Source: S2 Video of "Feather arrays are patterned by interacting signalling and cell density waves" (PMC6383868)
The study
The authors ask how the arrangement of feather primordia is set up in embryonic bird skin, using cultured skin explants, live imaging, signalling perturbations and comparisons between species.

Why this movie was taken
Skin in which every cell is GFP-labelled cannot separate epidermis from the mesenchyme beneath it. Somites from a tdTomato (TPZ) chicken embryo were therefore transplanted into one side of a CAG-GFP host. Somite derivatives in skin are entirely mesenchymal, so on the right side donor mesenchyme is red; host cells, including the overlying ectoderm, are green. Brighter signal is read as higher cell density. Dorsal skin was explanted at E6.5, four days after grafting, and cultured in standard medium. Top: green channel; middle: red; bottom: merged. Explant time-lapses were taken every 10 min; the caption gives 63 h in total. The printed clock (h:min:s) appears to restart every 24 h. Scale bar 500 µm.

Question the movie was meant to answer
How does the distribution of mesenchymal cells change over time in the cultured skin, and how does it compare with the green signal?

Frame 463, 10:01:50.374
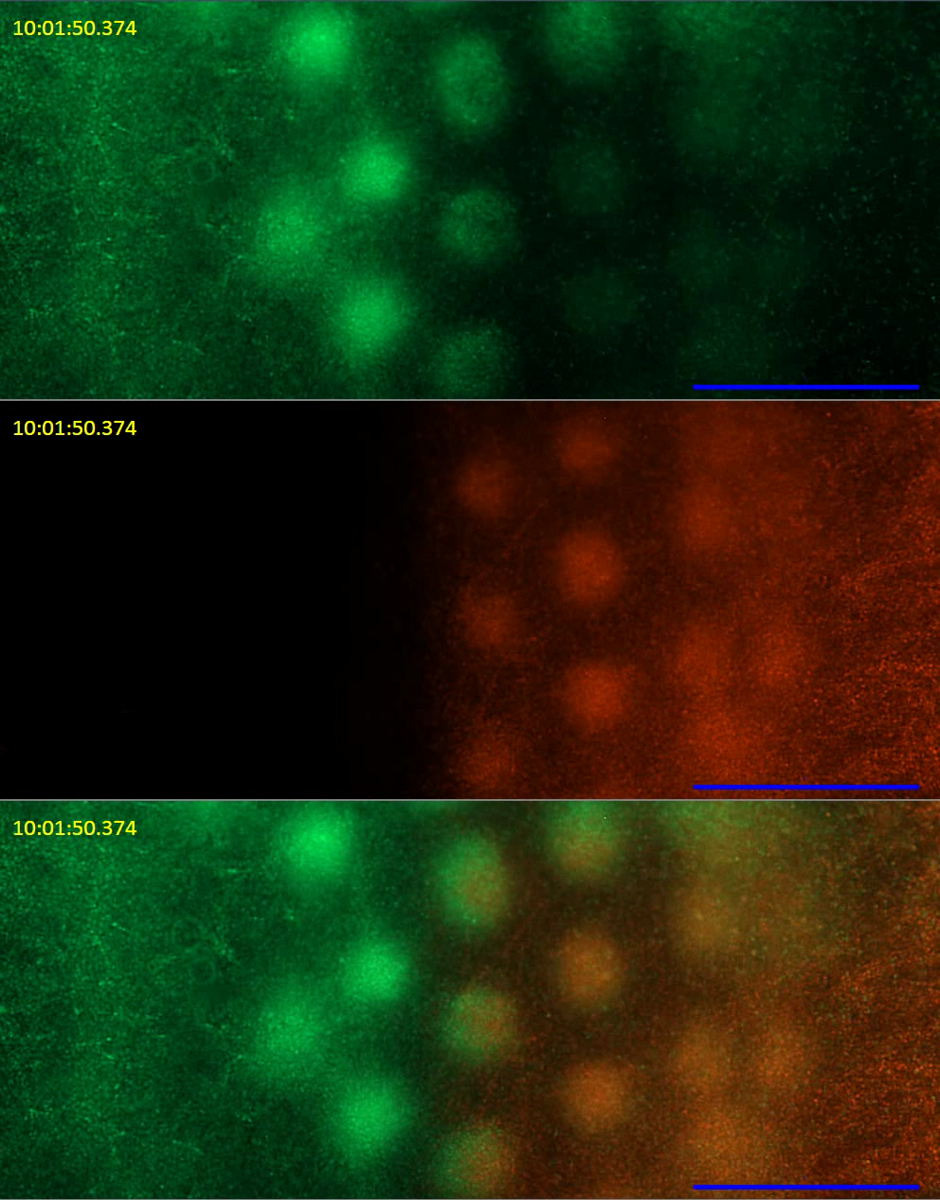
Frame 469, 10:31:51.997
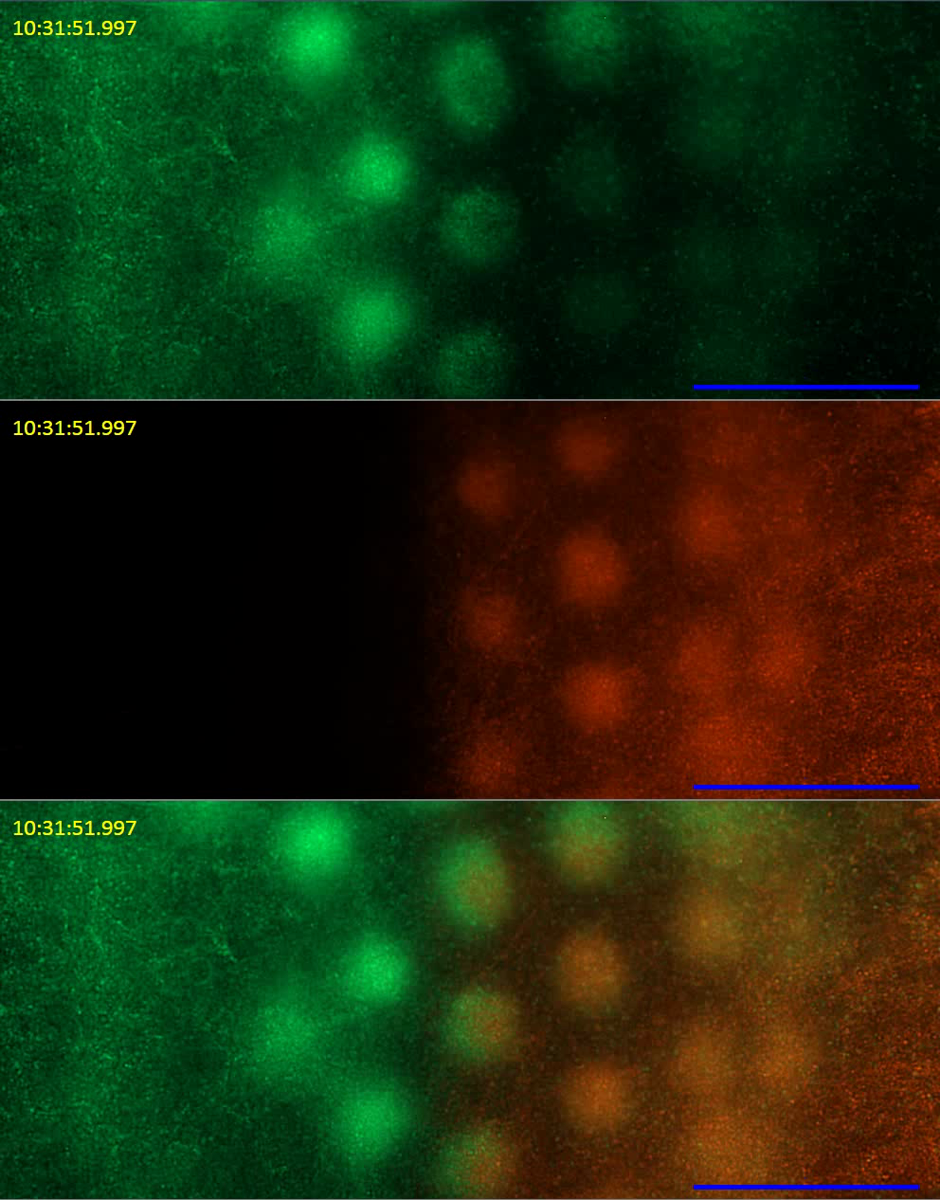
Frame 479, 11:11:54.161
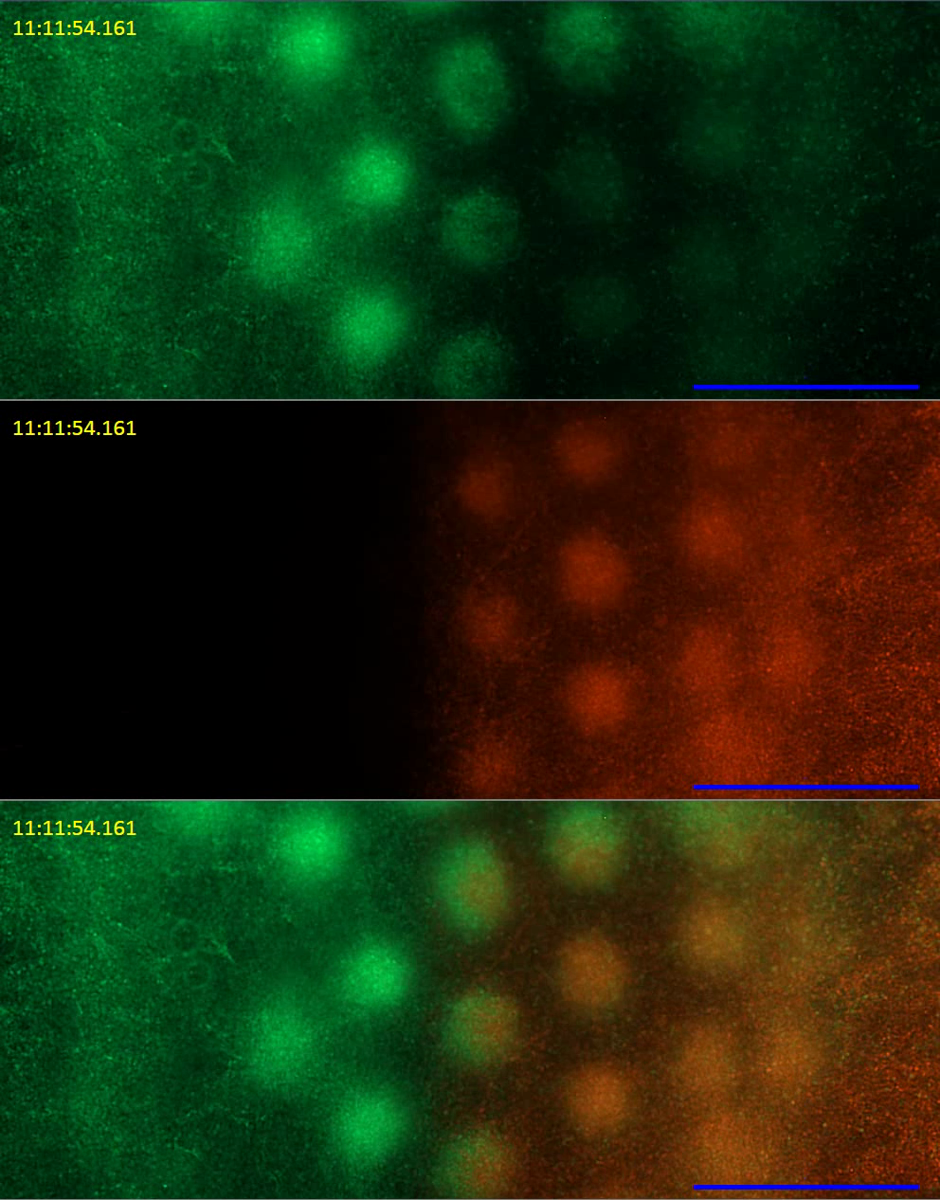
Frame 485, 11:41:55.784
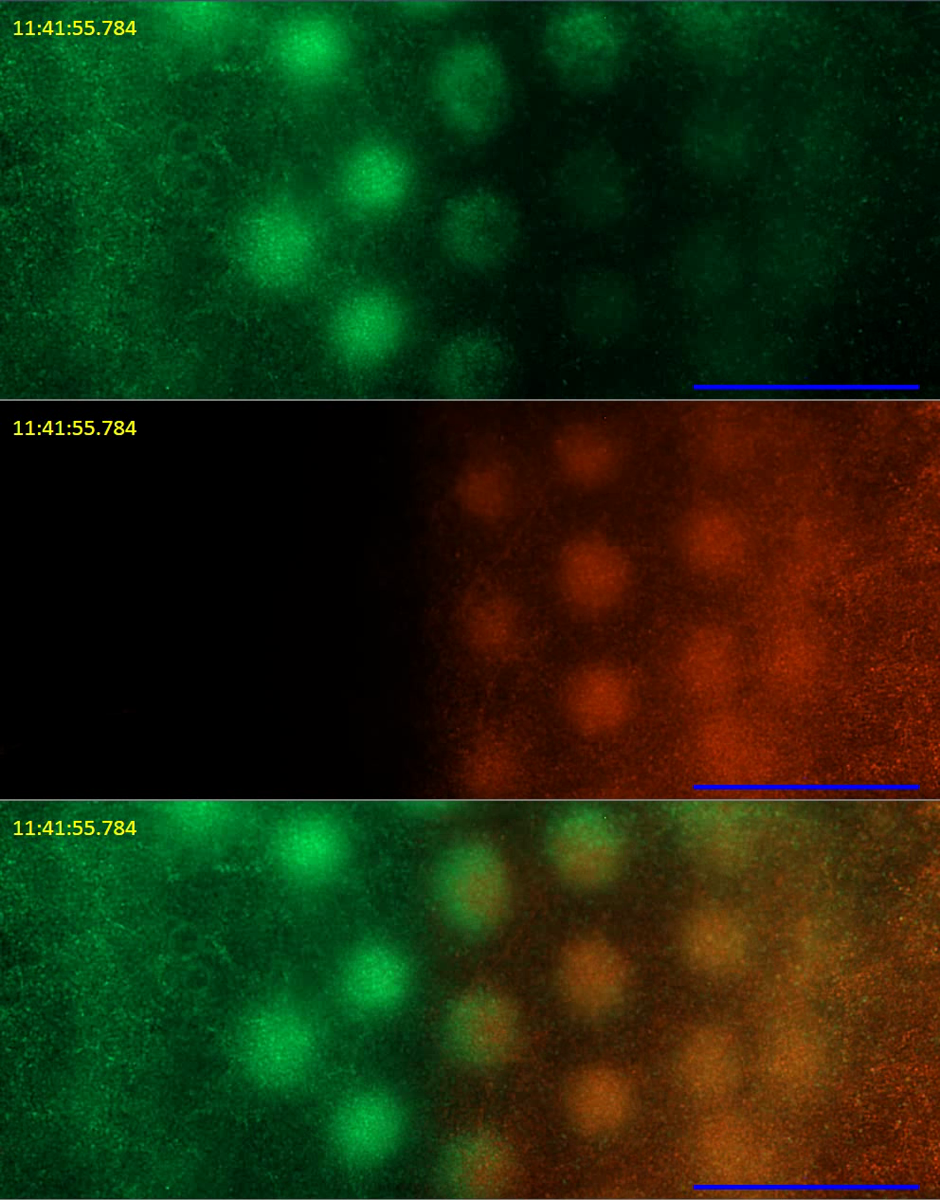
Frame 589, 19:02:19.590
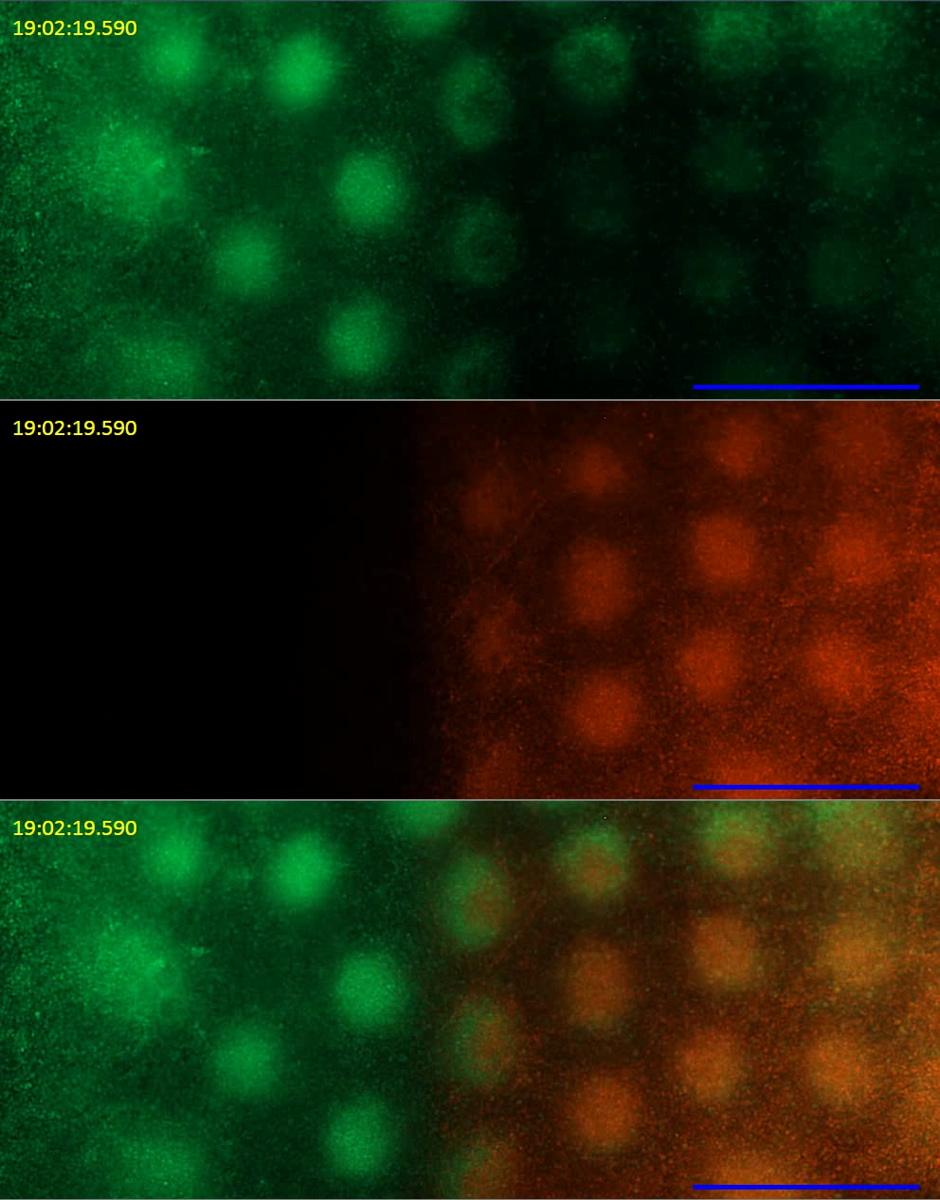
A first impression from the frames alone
The two sides of one explant seem to build different lattices: level, near-square outer rows in donor skin, staggered rows in host skin. Seen: by about frames 582-630 the third- and fourth-row donor tdTomato condensations sit almost level, with similar spacing along and across rows (roughly 0.25-0.28 mm). Host second- and third-row spots are staggered with nearest neighbours about 0.3 mm apart. Rows lie closer together mediolaterally on the host side, so five rows fit in view against four. The notes mention loose alternation on the donor side but not the left-right contrast. Established: chick dorsal feathers normally form a near-hexagonal array. Inference: if a field becomes competent faster than neighbouring rows can bias it, stagger could be lost; the donor band breaking up broadly at once would suit that. Graft history, tension or few spots could also explain it.

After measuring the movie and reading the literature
A short level stretch, not a square lattice
In one chick skin explant, three feather-bud pairs in the two outer rows of the grafted side briefly sit level, but the grafted side as a whole is nearer to hexagonal than the other side, and level stretches also occur in ungrafted skin.

What could not be tested comes first: there is one chimera, so no measurement here can show that donor dermis causes anything. The tests that could be run mostly went against the claim.

Seen. The donor fourth row lies level with the third for 3 of 3 buds at frames 565-589 and 2 of 3 at frames 613-685; later the top bud is half a period out and only the lowest ends level. The top bud is faint and near the frame edge when it looks level. The inner donor rows alternate or partly alternate: at frame 655, 2 of 6 donor values are level, both in that outer row pair, and 0 of 6 host values. So the level stretch is real, but short and temporary. The two rows have unequal bud spacing, so they slip out of step.

The square-versus-staggered contrast fails. Triangles joining neighbouring buds, which ignore row direction, give a median largest angle of 68-72° in donor skin and 83° in host skin (60° hexagonal, 90° square). The host patch resembles a square lattice turned by about 45°.

Ungrafted skin also has level stretches: 5 of 14 values on one side of S1 Video and 0 of 15 on the other, two successive level pairs in the Fig 2B control, and one pair in the S1B Fig control. This meets the reader's stated refutation.

The proposed cause, fast competence, has mixed evidence. For it, one fourth-row bud appeared 12 frames before its level neighbour, and the mean lag between these rows is shorter than on the host side (about 34 v 73 frames, two or three buds a row). Against it, the other timed level pair formed about 116 frames (8 h) apart, and row times overlap between sides. That two buds share a height because they split from one band is inference.

Against my own reading: in size-matched windows the two sides of S1 differ by at most 5° and 5% in area, while the chimera differs by 11-15° and 15-21%. A real side difference, opposite to the claim, is therefore not excluded; I give it about 0.1.

The source prints this explant in S10 Fig without comparing lattices, and reports about a quarter of untreated sites without six neighbours. The nearest published idea is a squared array without row-by-row emergence in penguins (PMC6791559). Best reading: ordinary local irregularity in a small field, about 0.80, counted in one chimera and one ungrafted movie.

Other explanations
1. Donor dermis becomes competent too fast and stagger is lost (reader's inference). About 0.06. For: D3c reaches half contrast 12 frames before D2c (443 v 455). Mean D2-to-D3 lag is about 34 frames, against about 73 for H2-to-H3, and D1b and D1c precede H1b and H1c. Against: the other timed level pair formed in sequence, D2b at frame 419 and D3b at 535 (about 8 h), and was still level. Times overlap: D2 419-491 v H2 411-451; D3 443-535 v H3 459-531. Only two or three spots per row; D1a and the spots at the top edge are poorly linked, and host GFP includes epidermis.
2. Graft history, dermis strain or side makes the halves pack differently, with the donor denser and more hexagonal. About 0.10. For: area per spot about 68,000-71,000 µm² donor v 81,000-88,000 host, beyond matched S1 differences. Against: one explant; the host half is missing no obvious bud, but is less settled.
3. Tension or culture distortion. About 0.04, not separable here: columns lean and drift, and orthogonal stretch alters spacing regularity in quail (PMC9584522). No tension was measured.
4. Imaging artefact. Rejected for the four clear D2/D3 spots. The top D3 spot is faint and near the edge when it looks level, so 3 of 3 may really be 2 of 3.

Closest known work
PMC6791559 (opened, passages), nearest to the reader's idea. Same: rows form in sequence, broadening the competent domain in simulation removes the sequence, and gentoo penguins form a regular squared geometry without row-by-row emergence. Differs: other species and simulations, not two halves of one chick explant.
PMC6383868 (source, opened), nearest to my reading. Same: untreated explants contain a minority of sites without six neighbours. Differs: no row phase and no donor-host comparison.
PMC9584522 (opened, passages). Stretch and Latrunculin alter spacing regularity. Differs: quail and penguin, spacing variability.
PMC6448946 (opened, passages). Primer on wave and no-wave arrays.
PMC3966816 (abstract opening only). Origin of dorsal dermis.
Left as new: only the description of this one level stretch, and an untested donor-host packing difference in one explant.

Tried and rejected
Corrections to my first draft: S1 counts are 5 of 14 and 0 of 15 (not 15 and 16), and detection shows 3 of 3 D3 spots level at frames 565-589. Back-tracking of the top D3 spot in a check wandered, so its phases come from detection. H4 tracks are unreliable before late frames. The hours printed in a check use a wrong frame rate (12 per hour; the supplied clocks give about 14), so I cite frames and convert from the clocks. Rank-test p values set aside because triangles are not independent. Fig 2B and S1B Fig were judged by eye. S3 Video not opened (9 h epithelial view).

